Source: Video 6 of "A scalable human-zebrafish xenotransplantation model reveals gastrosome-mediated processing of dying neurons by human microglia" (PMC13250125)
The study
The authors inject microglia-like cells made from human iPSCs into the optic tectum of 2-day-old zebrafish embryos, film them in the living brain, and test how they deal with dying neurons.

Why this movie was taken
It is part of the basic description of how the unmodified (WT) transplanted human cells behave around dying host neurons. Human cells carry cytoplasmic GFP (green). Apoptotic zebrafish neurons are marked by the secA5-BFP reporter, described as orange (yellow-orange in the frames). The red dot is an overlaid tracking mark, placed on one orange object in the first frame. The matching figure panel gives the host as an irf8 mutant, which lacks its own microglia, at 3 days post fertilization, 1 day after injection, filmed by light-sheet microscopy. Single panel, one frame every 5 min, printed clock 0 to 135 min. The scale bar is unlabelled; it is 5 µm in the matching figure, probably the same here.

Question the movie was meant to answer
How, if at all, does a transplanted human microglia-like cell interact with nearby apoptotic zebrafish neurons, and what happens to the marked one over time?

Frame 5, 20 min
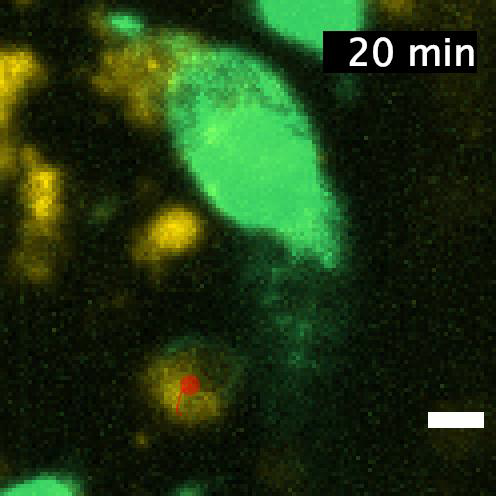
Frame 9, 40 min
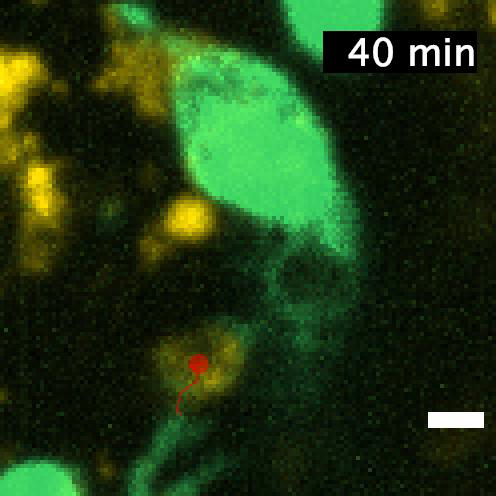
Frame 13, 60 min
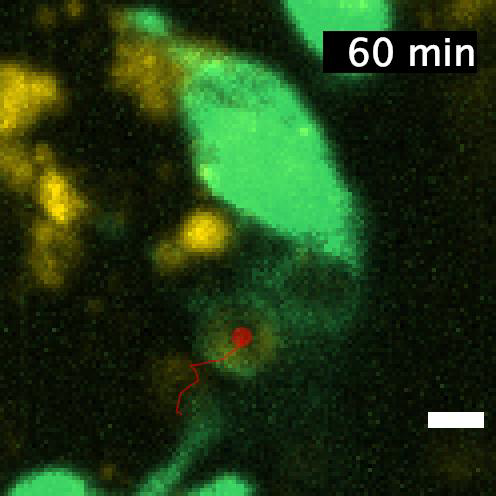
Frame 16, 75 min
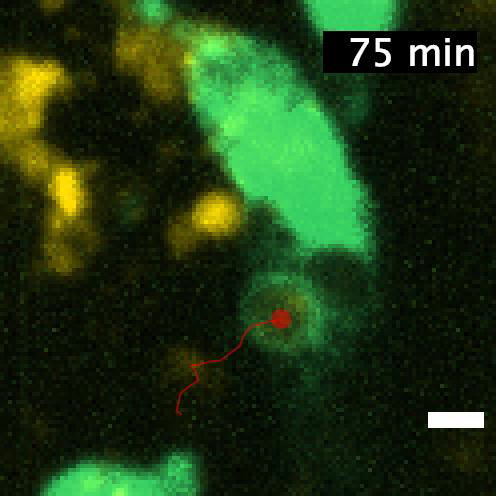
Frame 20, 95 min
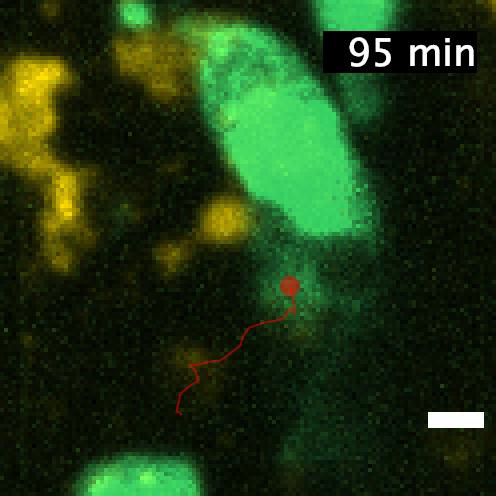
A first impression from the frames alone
A long-lived, secA5-free compartment as large as a corpse precedes the uptake. Seen: a GFP-poor round space about 7 µm across, dim from 5 min and sharp at 35-45 min, holds no secA5. The newly enclosed neuron is brought to lie beside it (60-90 min), and a similar compartment has a sharp rim at 120-135 min, its outer border continuous with the body's flank. It shows no obvious shrinkage. Inference: it could be an older phagosome whose label is gone, a large macropinosome or vacuole, or a membrane sheet wrapped around an unlabelled, possibly living, fish cell. If it is an old phagosome, loss of secA5 would precede volume loss by more than two hours, so secA5 would be a poor readout of digestion. Continuity through the blurred frames around 95-110 min is assumed.

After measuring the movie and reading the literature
Unlabelled hollow beside one human microglia-like cell
In one cell of one movie, a hollow roughly as wide as a dying neuron, with no detectable dying-cell label in the image shown, appears under a transplanted human microglia-like cell before and after it takes up a neuron, but whether it is a sealed compartment, and what it contains, is untested.

What cannot be tested comes first. This is one hollow beside one cell in one movie, with no z-stack, host-cell label, lysosome marker or fluid dye. Whether it is sealed, and what it holds, is unknown.

While the human cell takes up a marked dying neuron, a dim round hollow outlined by GFP lies under its taper. It is visible from 5 min, sharp at 35-45 min and clear again at 60-65 and 120-135 min. A blind search finds it in 21 of 28 frames, with 7 scattered hits elsewhere, so it is not noise. Its width from 30 min on is 6.4-7.5 µm, like the new phagosome (7.0 µm at 50 min), but the centres were hand-placed and the radius range limited; a free fit scatters over 3.6-7.1 µm. Constant size is therefore only loosely supported.

No secA5 is detectable in any of 28 frames: -0.020 to +0.003, against 0.181 in the fresh phagosome and about zero in empty discs. A residue below about a tenth of a corpse is not excluded.

Two measurements go against a long-lived sealed compartment. The rim is complete in the plane in only 8 of 28 frames, while the tracked phagosome passes in 5 of 7. And the outer rim is lost at 80-115 min, so one continuous object is likely but not shown. Against the opposite reading, an open gap, at least 7 of 8 sectors close in 20 of 28 frames.

The tracked corpse gives a warning: its secA5 falls to about zero at 90-105 min and label is seen there again at 115-135 min. Absence in this display is not absence in 3D, although the hollow lacks label throughout.

I slightly favour processes or a sheet around unlabelled host tissue, given the incomplete rim and the hollow loops in Video 3, though those change within minutes. An older phagosome or gastrosome-like vacuole fits the size (Fig. 3E), but no corpse is seen entering and the published gastrosome carries secA5. Motion does not decide, since tissue drifts with the body.

The hollow is visible but unmarked in Fig. 2G. The authors state that all observed phagosomes contained secA5; this would be an exception only if it is a phagosome. I saw no match in sampled frames of three other secA5 movies. The nearest opened paper, PMC9674339, describes branch-tip phagosomes, and vacuoles in zebrafish microglia are ordinary (PMC8647916). What is left is a real, ambiguous single case.

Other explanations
(1) Older phagosome or gastrosome-like vacuole with little secA5, about 35%. For: similar size to the new phagosome; WT human cells in irf8 hosts have gastrosomes with a median near 7-8 µm as read by eye from Fig. 3E; rim closes at times; next to the body. Against: no corpse is seen entering; no label, while the Fig. 3F gastrosome is secA5-positive and gastrosomes are called perinuclear; outer wall incomplete in 20 of 28 frames. 
(2) Macropinosome or fluid vacuole, about 10%. For: round, no secA5. Against: no clear growth or shrinkage; no dye test. 
(3) Open gap between processes, or two objects before and after 95 min, about 10%. For: open outer side, blur at 80-115 min. Against: similar size and place on both sides of the blur. 
(4) Noise, compression or display artefact: rejected; it recurs in the blind search in 21 of 28 frames, is visible in published GFP panels, frames are not repeated, and the background is above zero in all channels.

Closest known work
Nearest opened: PMC9674339, zebrafish microglia engulf secA5-marked neurons at branch tips, retract phagosomes to the soma, where lysosomes fuse, and about 40% of cups abort. Same process; no label-free long-lived hollow in the passages read. 
PMC13250125 (source, opened): phagosomes and gastrosomes of this size in these cells, reported as carrying secA5. 
PMC8647916 (opened): vacuoles counted in membrane-labelled zebrafish tectal microglia, more in rnaset2 mutants; shows vacuoles are ordinary, but they were not followed against secA5 in the passages read. 
Not opened, seen in searches only: PMC4553390, PMC7612538. The 2019 gastrosome paper was not found. 
Left as new: only one hollow without detectable secA5, of unknown nature, in a human cell in fish.

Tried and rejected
Noise/compression artefact (rejected). A permanently closed rim: came out against, 8 of 28 frames. Automatic size and centre fit: unstable, 3.6-7.1 µm. Motion with body versus tissue: not decisive. Bleaching: left-field label does not decline, but the nearby bright blob does, so not fully excluded for late frames. The first unmixing used a wrong yellow patch; its secA5 panel was discarded and redone. A check returned no output.

